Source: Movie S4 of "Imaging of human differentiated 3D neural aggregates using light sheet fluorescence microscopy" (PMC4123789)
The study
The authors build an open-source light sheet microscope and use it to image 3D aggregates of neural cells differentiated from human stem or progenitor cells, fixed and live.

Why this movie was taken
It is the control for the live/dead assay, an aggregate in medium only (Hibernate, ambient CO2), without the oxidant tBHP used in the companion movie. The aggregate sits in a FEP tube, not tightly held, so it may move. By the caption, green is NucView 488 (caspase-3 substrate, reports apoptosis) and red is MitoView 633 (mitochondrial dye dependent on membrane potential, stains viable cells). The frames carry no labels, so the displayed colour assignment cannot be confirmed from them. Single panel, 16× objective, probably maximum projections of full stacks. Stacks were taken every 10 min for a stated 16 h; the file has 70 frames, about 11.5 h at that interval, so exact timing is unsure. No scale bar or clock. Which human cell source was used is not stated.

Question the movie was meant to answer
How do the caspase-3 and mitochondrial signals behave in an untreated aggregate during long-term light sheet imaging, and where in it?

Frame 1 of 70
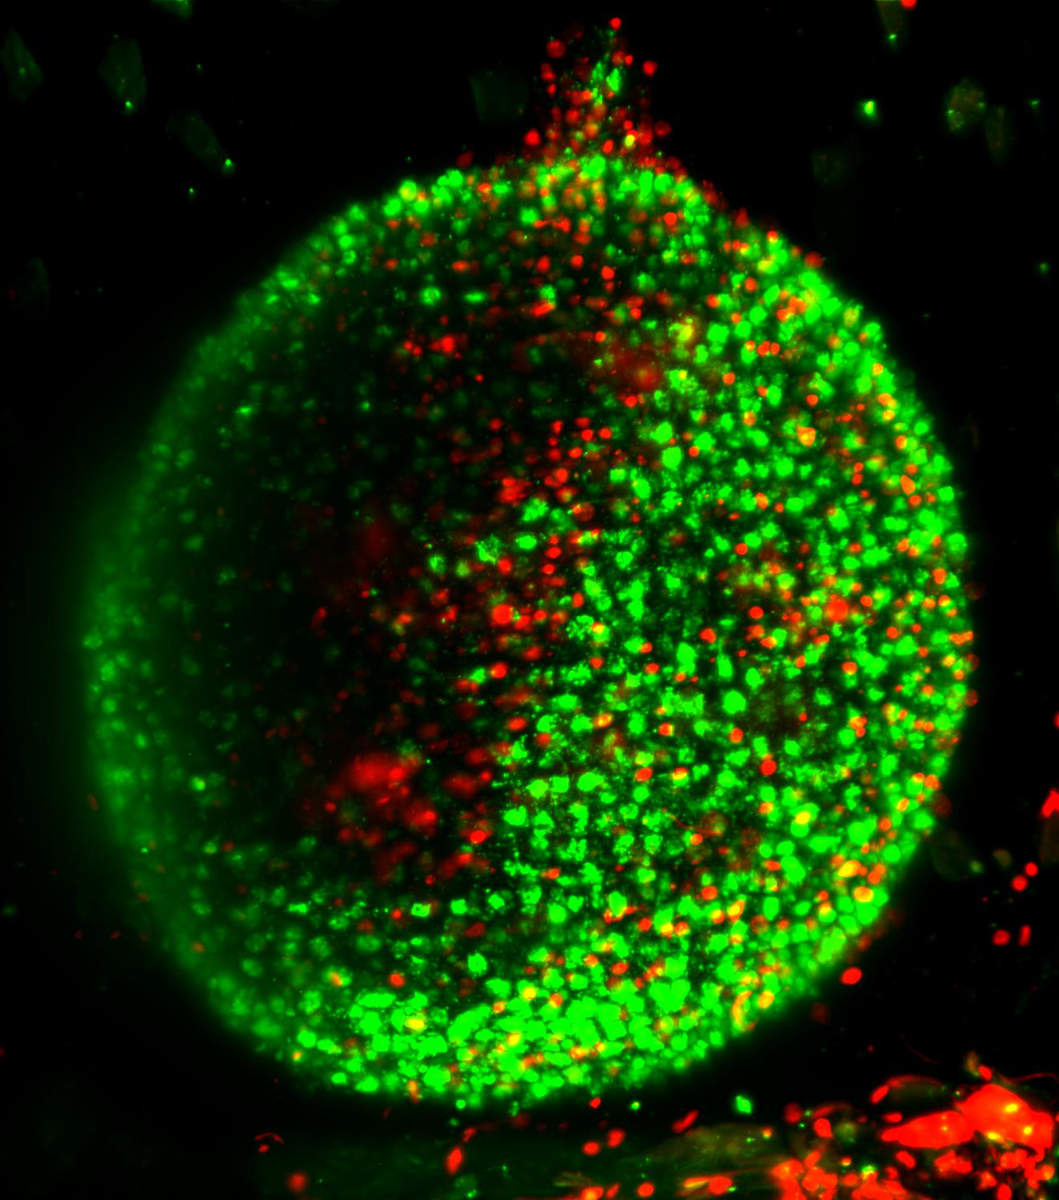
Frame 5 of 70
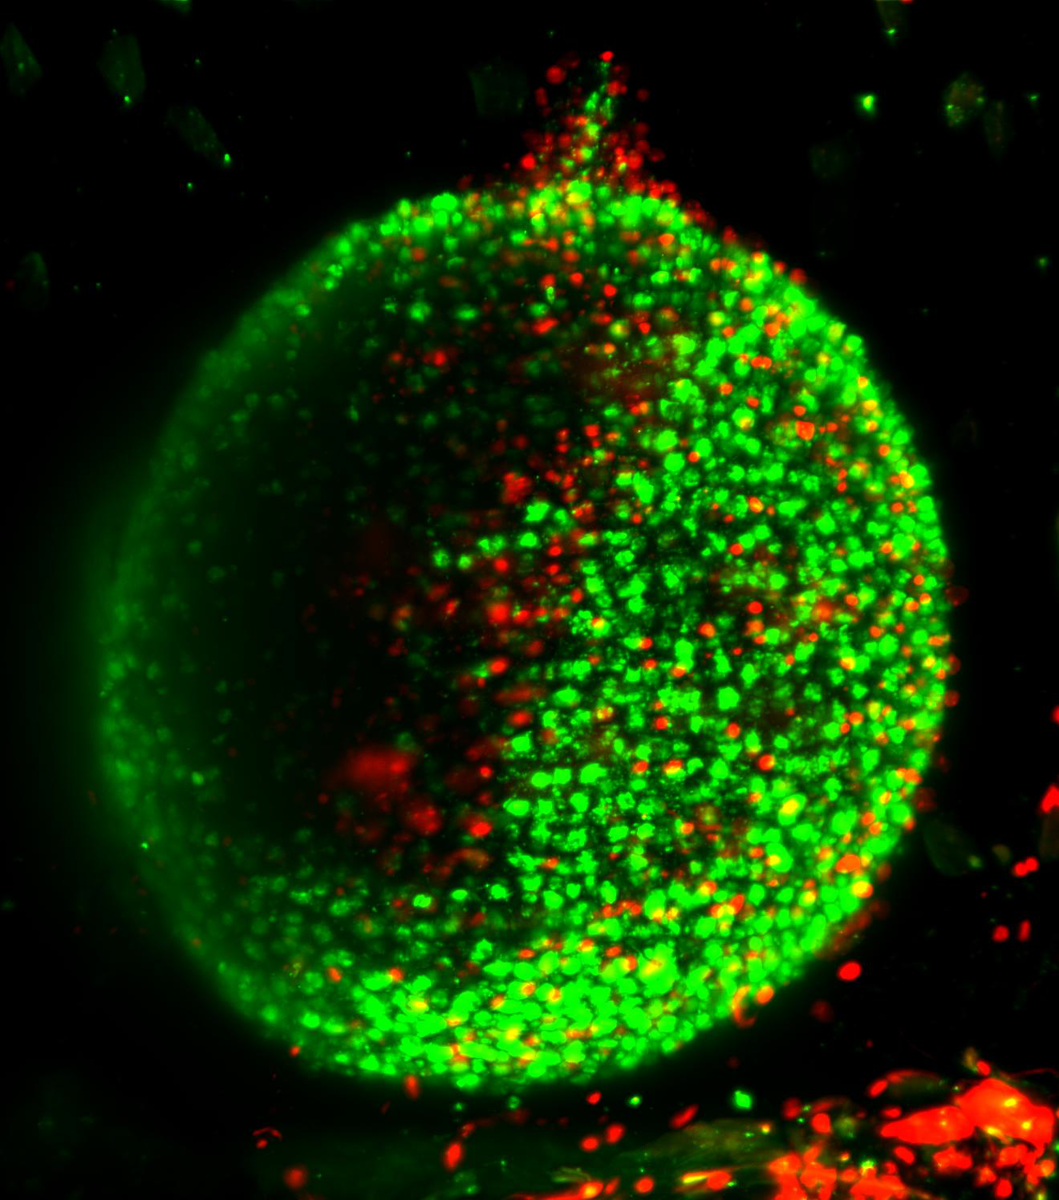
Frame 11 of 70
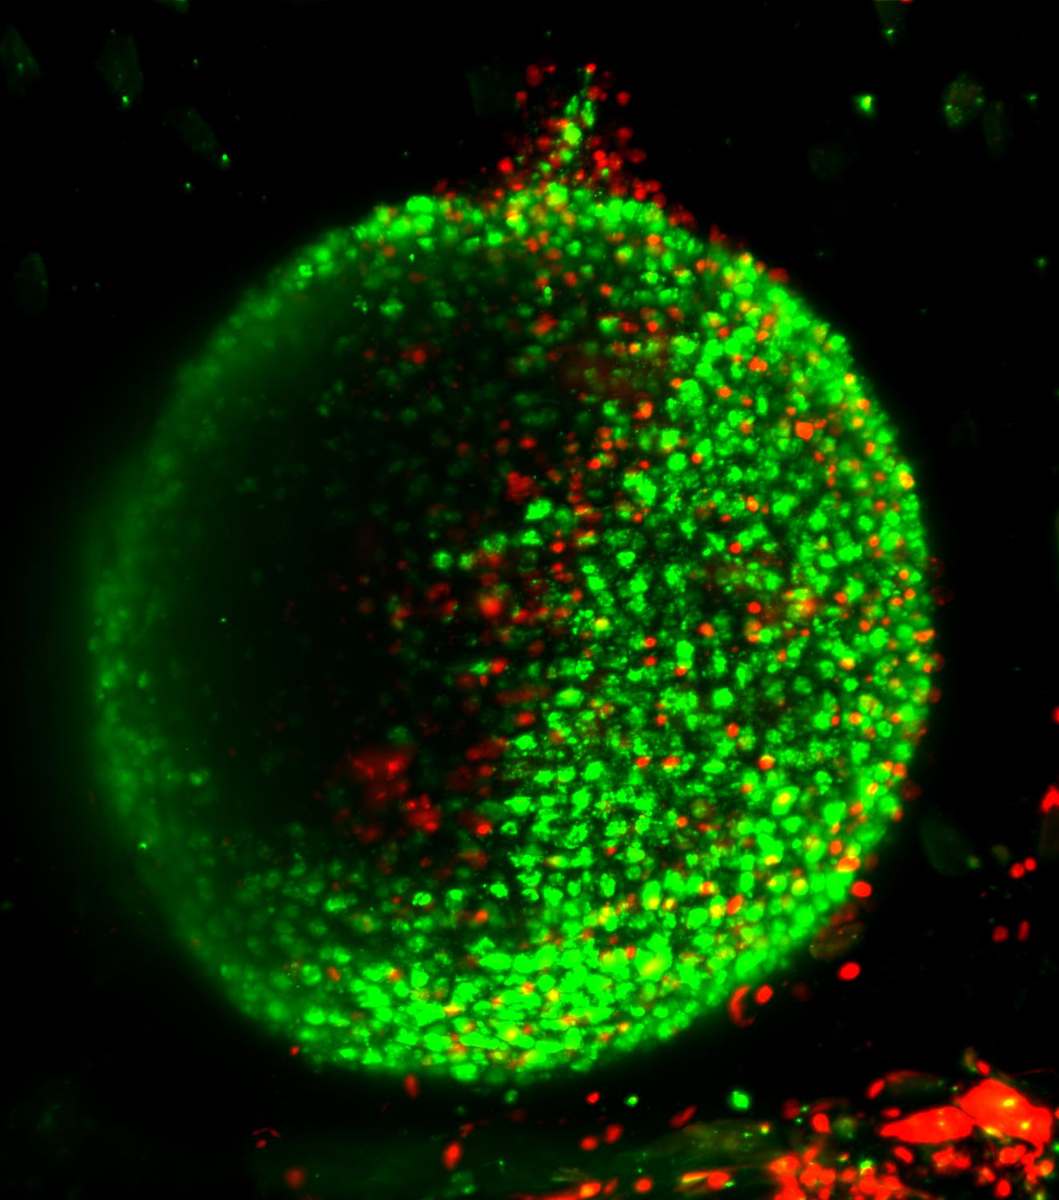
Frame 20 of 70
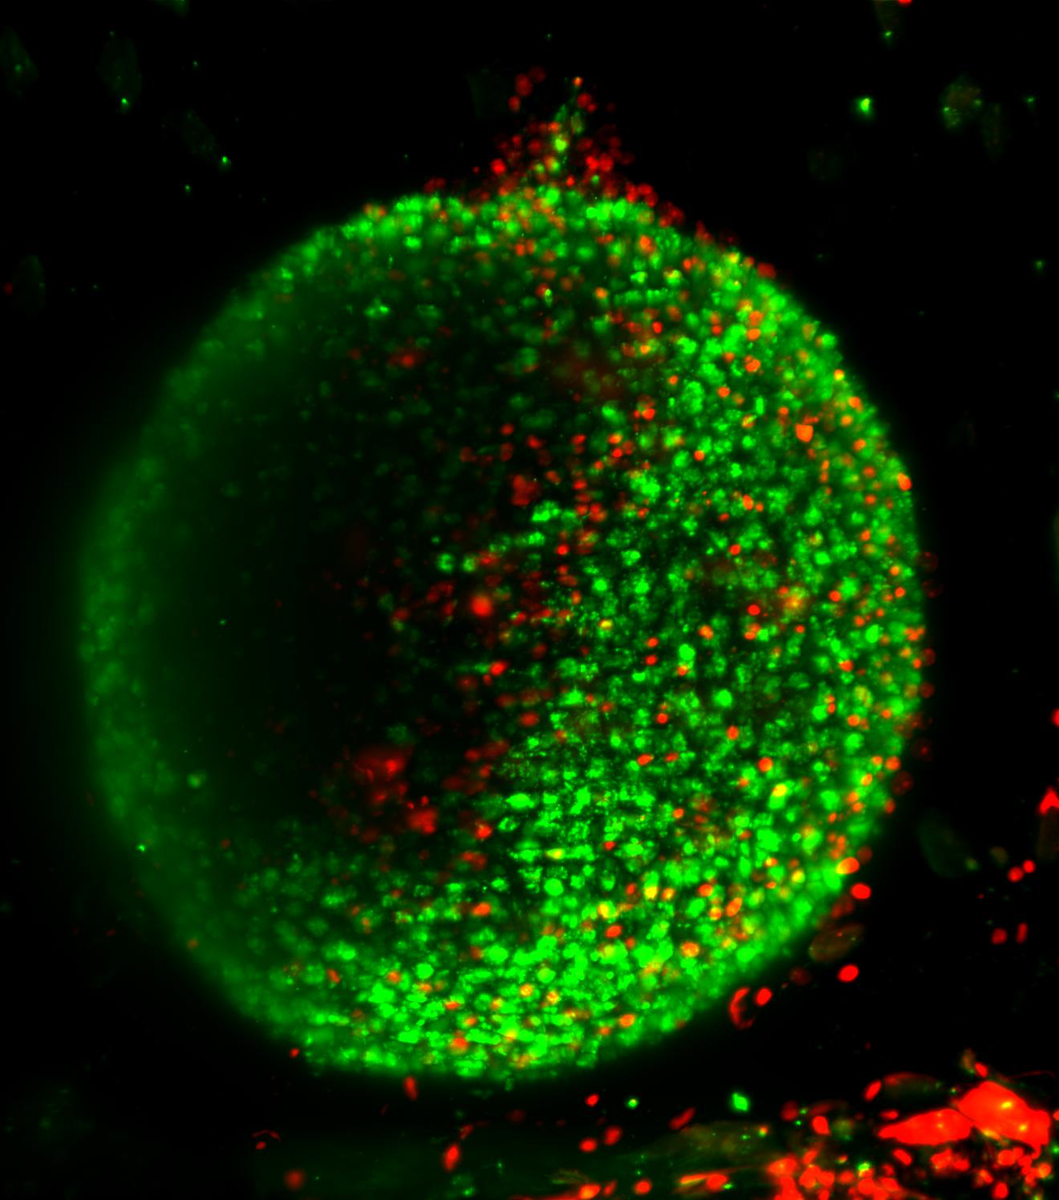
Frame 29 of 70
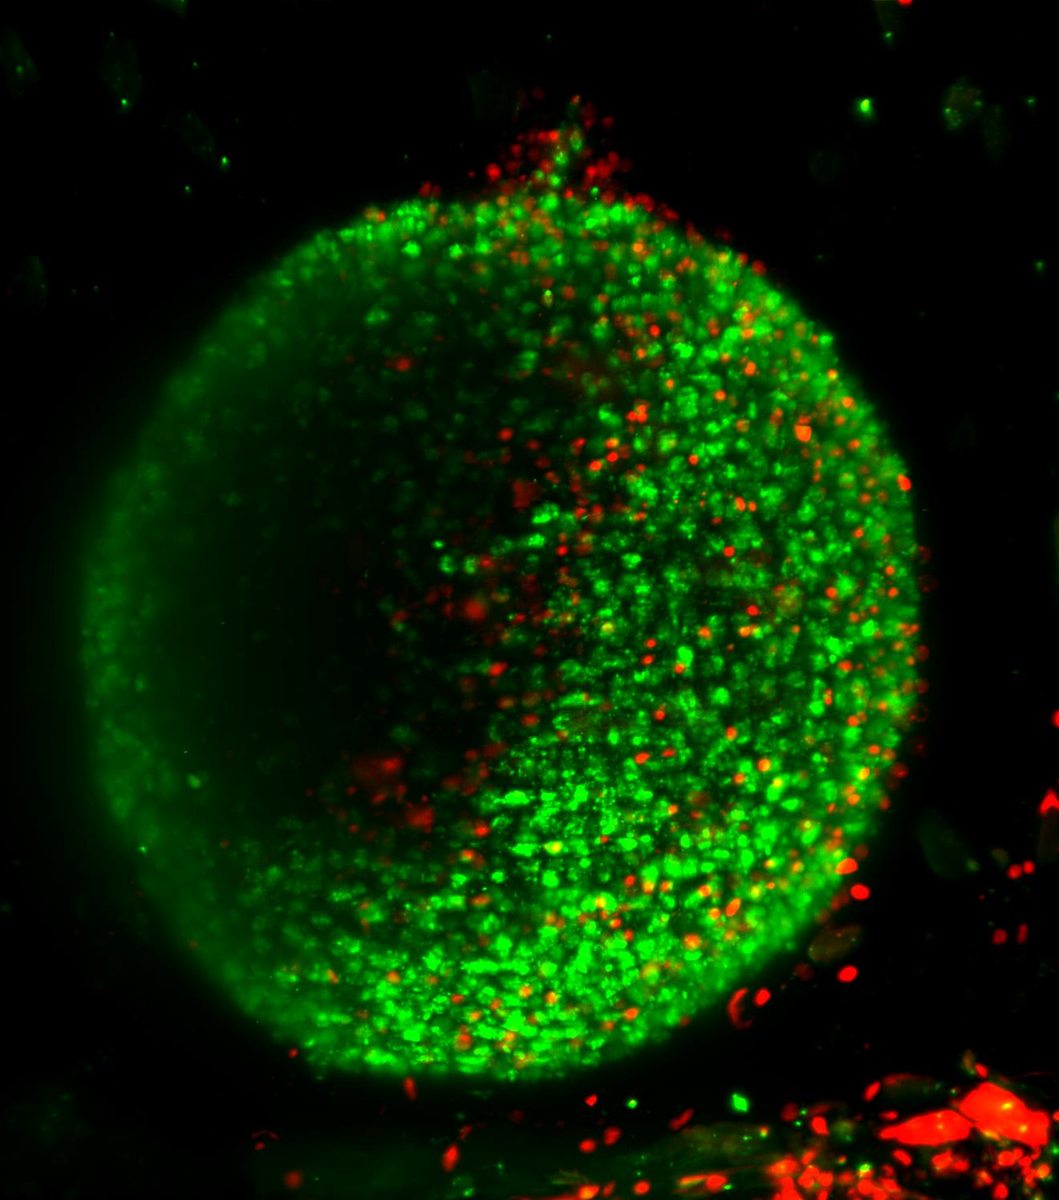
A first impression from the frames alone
Contraction in phases: early shortening, near pause, then sustained one-sided contraction. Frames: the rim draws in early, barely moves around frames 11-29, then retreats steadily from about frame 38 to the end, while cells keep their neighbours and the opposite pole stays nearly fixed. My notes put the total diameter loss at 12-13%. Knowledge: actomyosin tension compacts neural spheroids, and osmotic or apoptotic volume loss also shrinks tissue. Inference: two processes may be involved, an early passive one (osmotic or settling) and a later active or stress-driven one pulling toward an attached base. The background does not mention shrinkage in the control.

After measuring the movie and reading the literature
Untreated neural aggregate shrinks: fast, slow, then faster
The one ball of human neural cells filmed as the untreated control lost about an eighth of its width, quickly in the first hour, slowly for the next few hours, and then somewhat faster until the film ended; why is not known.

No test of cause was possible: there is one untreated aggregate, only projections, no matched replicate and no inhibitor, osmolarity or light-dose control. What follows is about that one aggregate.

It does shrink. Equivalent diameter falls from 930 to 806 px, 13.3%, and 72 of 72 rim directions move inward once stage drift is removed. Of 4,410 neighbouring patch pairs, 3,925 come closer and 485 do not; the median distance ends at 0.846 of its start. The tracker recovered a known synthetic shrink. Dimming is not the cause, because both oxidant-treated aggregates in Movie S5 swell while their green fades. Static debris keeps its spacing, and rotation of a few degrees cannot replace shrinkage in a sphere model.

The rate changes. By pair distance it is -2.0% of area per frame at frames 2-7, about -0.2 at 7-29, and -0.4 to -0.45 from frame 38 onward. Rim and affine estimates give the same order. I earlier called frames 7-19 a stop. That rested on the affine fit; pair distance and rim still fall slowly, so 'near pause', the first reader's wording, is correct, and the later speeding-up is two- to threefold and gradual.

One-sidedness is partial. Tuft and right rims move 89 px, bottom and left 35 and 26 px. A shrinking ball settling toward a low-left support would do the same, so a directed pull toward an attached base is not shown.

The cause is open. The early step, with a time constant of about 33 min, suits water loss after a change of medium or temperature, and osmotic loss of this order is known in spheroids. Against it, neither S5 aggregate, nominally in the same medium, shows the step. A handling or flow event is a serious rival. The later phase may be declining tissue condition or tension-driven compaction, which is known in other spheroids and partly depends on myosin. Apoptosis fits poorly: red spots fall in the control, rise under oxidant, and the oxidant aggregates swell. That red rises with oxidant also makes the caption's colour assignment doubtful.

The paper does not mention shrinkage in the passages read, yet Figure 6A shows it, while the text calls the control viable. Figure 6B shows no shrinkage. Spheroid compaction and osmotic shrinkage are ordinary; only the fast-slow-faster course is unreported as far as I searched. Its main value is a caution: this control was not unchanging.

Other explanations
(a) Dimming or threshold artefact, <3%. For: fixed thresholds overstate the loss, about 29% of area. Against: 3,925 of 4,410 pairs shorten; S5 dims without shrinking.
(b) Rolling, tilt or loss from the z-range, <5% as main cause. For: fitted rotation of 2-4 degrees, and deep features fade. Against: removing shrinkage from the sphere model raises the residual from 9.5 to 23.3 px for frames 1-70 and from 3.0 to 6.9 for 1-7. For frames 7-19 it does not (3.27 to 3.37), so rotation can account for that interval.
(c) Magnification change, <1%: debris spacing is constant.
(d) Actomyosin or surface-tension compaction: late about 30%, early about 15%. For: blebbistatin-sensitive compaction is known. Against: no inhibitor; S3 aggregates do not shrink, but only 25 min in agarose.
(e) Apoptotic shrinkage, late about 15%. Against: red spots in S4 fall (689, 507, 493, 447, 354 at frames 1, 7, 19, 38, 70) while S5 rises (383 to 814) and swells. Spot counts also depend on dimming and depth. Red rising with tBHP suggests displayed red may be NucView, contrary to the caption; the labels are unresolved.
(f) One-off flow or handling event on top of one continuous shrinkage, about 30%. For: absent from S5; shrinkage never clearly reaches zero by pairs or rim. Against: late rate 2-3 times the slow rate.

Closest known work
Nearest: PMC6329783 (opened): fibroblast spheroids compact over 24 h then hold size; blebbistatin reduces but does not abolish it. Same: a spheroid shrinks over hours. Differs: newly forming fibroblasts, plateau rather than later speeding up. Left as new: only the fast-slow-faster course in one already formed neural aggregate.
PMC8064752 (opened): osmotic compression; about 10% aggregate volume loss with small dextran; loss under compression attributed mainly to matrix dehydration. Differs: imposed osmolytes.
PMC11069407 (opened): glioblastoma spheroid volume changes over 120 min with a drug acting on ion transport; poroelastic model. Differs: drug, collagen.
PMC6308197 (opened): rod microtissues contract strongly within 24 h of self-assembly. Differs: cell type, assembly.
PMC11567556 (opened): low-dose phototoxicity in organoids; no tissue shrinkage in the passages read.
PMC12889691 (listed only): starvation-induced cell swelling, the opposite sign.

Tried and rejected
My first draft claimed a real stop at frames 7-19 from the affine fit. Pair distances (-0.24% area per frame, CI -0.32 to -0.14) and rim (-0.17) contradict it, so I withdraw it; the affine fit is sensitive to rotation. I also corrected a misread diameter: 887 px belongs to frame 9, and frame 10 is 886.
Fixed-threshold outline: overstates the loss because of dimming. Drift, zoom and rolling: too small for the total, but rolling could account for the small changes at 7-19. Strictly one-sided pull: rejected. Shrinkage following green loss: not supported by S5. Isotropy: pairs and rim near isotropic, but the interior affine fit is not (-17% vertical, -9% horizontal). 485 of 4,410 pairs did not shorten over the movie. S3 strain is coarse (correlation down to 0.82).

